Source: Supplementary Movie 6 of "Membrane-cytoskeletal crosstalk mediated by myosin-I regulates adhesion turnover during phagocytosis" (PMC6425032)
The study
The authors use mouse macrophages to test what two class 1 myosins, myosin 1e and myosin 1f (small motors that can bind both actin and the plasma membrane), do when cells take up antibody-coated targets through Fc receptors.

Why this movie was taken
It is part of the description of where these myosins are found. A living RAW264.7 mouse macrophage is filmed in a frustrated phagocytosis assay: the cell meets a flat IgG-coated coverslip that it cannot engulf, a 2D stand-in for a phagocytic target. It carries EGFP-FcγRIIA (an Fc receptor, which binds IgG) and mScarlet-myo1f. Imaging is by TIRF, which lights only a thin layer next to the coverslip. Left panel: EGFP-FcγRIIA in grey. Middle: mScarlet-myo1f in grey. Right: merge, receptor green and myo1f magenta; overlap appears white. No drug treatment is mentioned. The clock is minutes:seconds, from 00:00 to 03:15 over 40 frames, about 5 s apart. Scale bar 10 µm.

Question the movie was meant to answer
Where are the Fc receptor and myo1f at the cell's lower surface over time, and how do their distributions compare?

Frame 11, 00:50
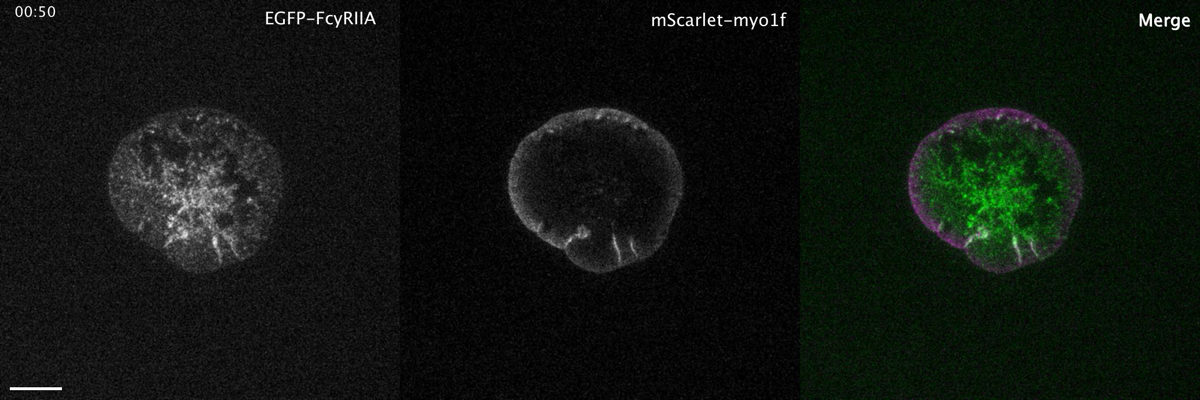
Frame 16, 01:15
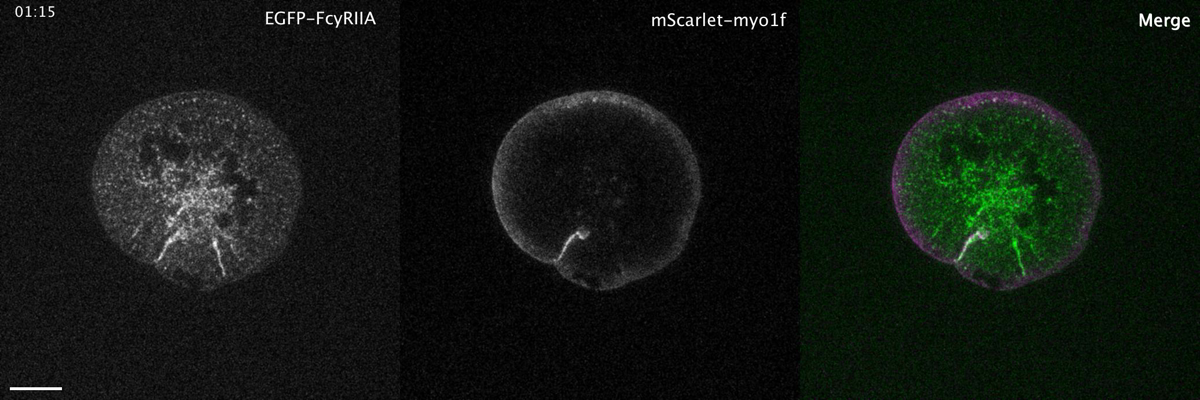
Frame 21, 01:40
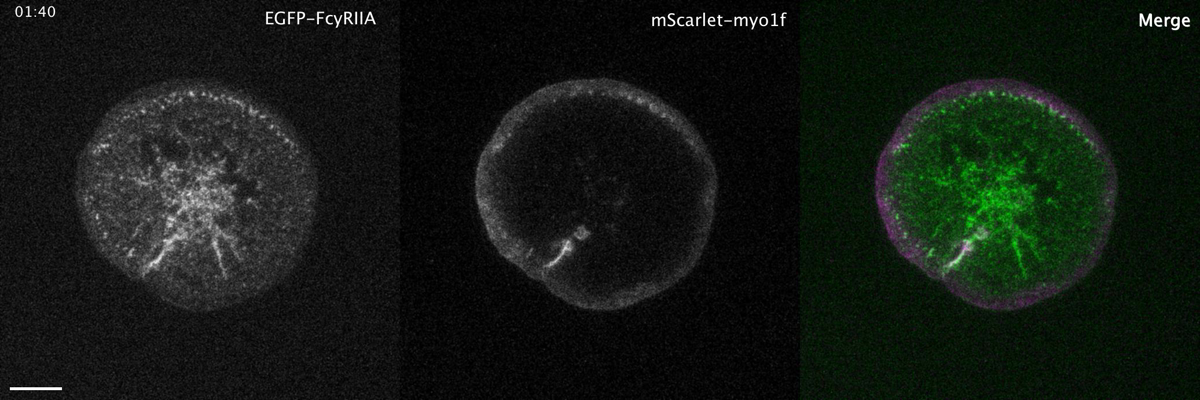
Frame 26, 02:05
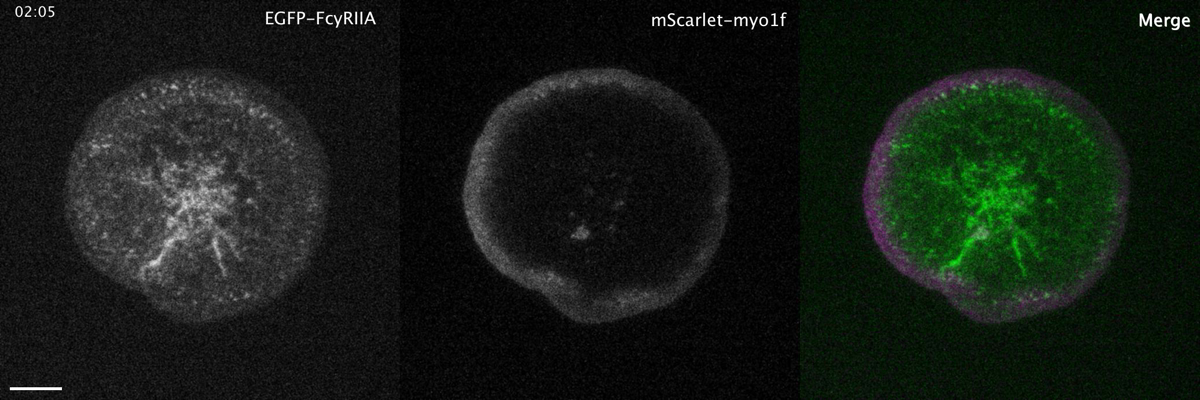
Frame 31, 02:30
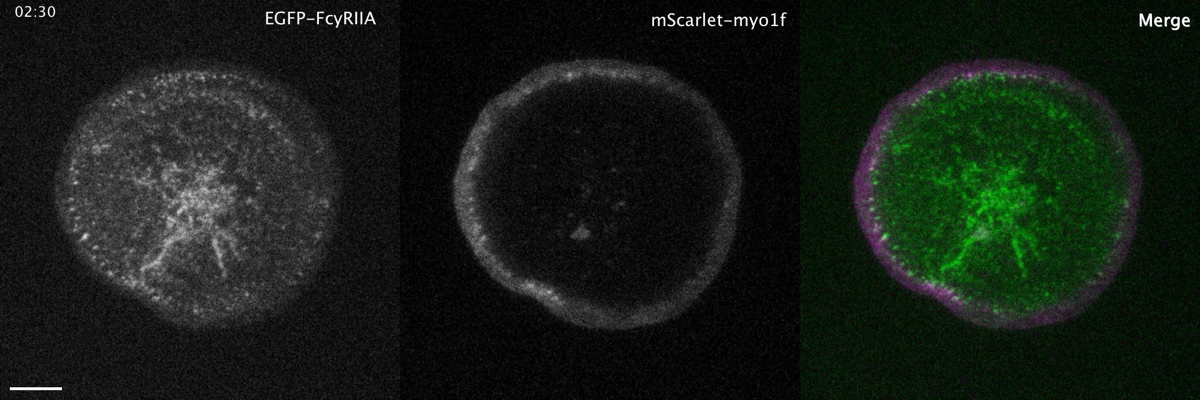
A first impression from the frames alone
Myo1f appears to reach peripheral puncta before receptor finishes gathering there. Seen (as noted frame by frame): at 00:45 myo1f spots are already bright while receptor at the same places is still building. At the end, myo1f on the margin puncta plateaus near 03:00 while FcγRIIA keeps brightening. Established knowledge: the usual scheme runs from receptor clustering through signalling to actin. Inference: at these sites a pre-existing actin and membrane structure carrying myo1f may concentrate or trap receptor, so that clustering is partly downstream of the cytoskeleton. A fold touching down could also raise both signals, but by itself it would not give a consistent delay.

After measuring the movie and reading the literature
Myosin leaves receptor spots first, not arrives first
In one filmed macrophage gripping an antibody-coated surface, myosin 1f and the Fc receptor brighten at shared spots with no resolvable head start for either at 5-second frames, and the myosin then fades within seconds while the receptor stays.

What cannot be tested comes first: frames are 5 s apart, channel order is unstated, the receptor movie has no membrane marker, and receptor clusters were not imaged in myo1e/f-deficient cells. Whether myosin gathers receptor is therefore untested here.

When a macrophage spreads on IgG it cannot swallow, it grips the surface at spots holding Fc receptor, actin and myosin 1e/f. The first reader saw myo1f bright while receptor was still building. In this one cell the order of peaks is real: myo1f peaks first at 139 of 244 spots, together at 88, later at 17. On the last row myo1f levels off around frames 37-38 while receptor keeps rising.

The difference is mostly in departure. Mean half-rise differs by 0.31 frame, but the fall by 3.5 frames (n=136). Relative to local background the rise difference is -0.07 (interval -0.23 to 0.08). The myo1f belt is about to move outward when a spot forms while receptor background still climbs. One shared onset on those backgrounds predicts raw lags of 0.11, 0.28 and 0.26 frame in three windows; 0.13, 0.26 and 0.34 were seen. Spot by spot, receptor reaches half its own peak later at 93, together at 112, earlier at 39; the shared-onset simulation gives about 104, 108, 33. With noise-matched thresholds it is 43, 107, 75 against about 44, 85, 84. The simulation borrows its time course from the same data, so it shows a delay is unnecessary, not zero.

Some measures disagree. Raw counts favour myo1f (65 vs 12 of 136), receptor-selected spots keep a 0.61-frame fractional lag, and the late flank exceeds the null slightly. Conversely, all 278 spots pooled give a receptor-first fractional lag of 0.27. Sign depends on selection and normalisation.

Movie 7 is the only other receptor/myo1f movie. There sum-selected spots (n=460) rise receptor-first by 0.47 frame; single-channel selection flips the sign, and the earlier myo1f fall seen on sum selection is absent on receptor selection. Early arrival repeats in 0 of 1.

The text, Fig. 3e, Fig. 7 and Supplementary Fig. 5 show where the proteins are, not their order. The Peer Review File states that receptor spots brighten as the actin-myosin wave passes, then dim without disassembling, unlike actin or myo1e/f spots. Receptor held by fixed IgG is inference. Only timing numbers are left as new; a brief myo1f lead at a few spots remains possible, at about 6%.

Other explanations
(1) A myo1f/actin structure that then traps receptor: about 6%. For: single early-arc puncta (th305, th220), raw counts 65 vs 12, late-flank excess. Against: fractional counts 76/102/66 and noise-matched 43/107/75 near the null; Movie 7.
(2) Receptor first by less than one frame: about 12%. For: fractional -0.27 in 278 puncta, Movie 7 -0.47. Against: -0.07 with CI spanning 0 in the 136-puncta set; selection-sensitive.
(3) Sequential channel exposure as main cause: about 5%. The Fig. 3e system lists one camera and no channel order or delay, so a small offset cannot be excluded.
(4) Folds or tongues touching down: contributes on the early arc, where spots lie at joined tongues; gives coincident onset, not a delay. No membrane marker here.
(5) Registration or display artefact: about 2%; best shift (0,0) to (0,1) px, stable background, no repeated frames.

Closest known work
PMC6425032 (opened) is nearest: same movie, receptor persistence after myo1 stated in its review file; what is left is only the per-punctum timing numbers. PMC4789268 (opened): FcγR-IgG microclusters form at pseudopod leading edges, recruit Syk, then move inward; mobile IgG, no myosin I. PMC8585483 (opened): myo1e/f at tips of actin teeth on beads; cites Jo et al. 2021 on Arp2/3 and IgG-FcR microclusters, nearest to 'clustering downstream of actin' (citation only, not opened). PMC13142426 (opened, preprint): Myo1e/f dKO phagocytic podosomes, suggests teeth sustain receptor engagement; no receptor timing in passages read. PMC7177449 (opened): review, no timing in passages read. PMC3206032 (abstract only): integrins engage downstream of ventral actin waves, an analogous order for another receptor.

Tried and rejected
Isotropic difference-of-Gaussians cross-correlation gave a late myo1f lead (0.626 vs 0.576) but keeps the belt itself; replaced by tangential filtering. Selection on one channel was rejected as biased in opposite directions in both movies. Tracking to local maxima left a noise floor before onset; fixed positions used. Unmatched z thresholds were replaced by own-peak and noise-matched thresholds with a simulated null. Not done: membrane-marker or dKO receptor comparison, as no listed movie pairs either with FcγRIIA.

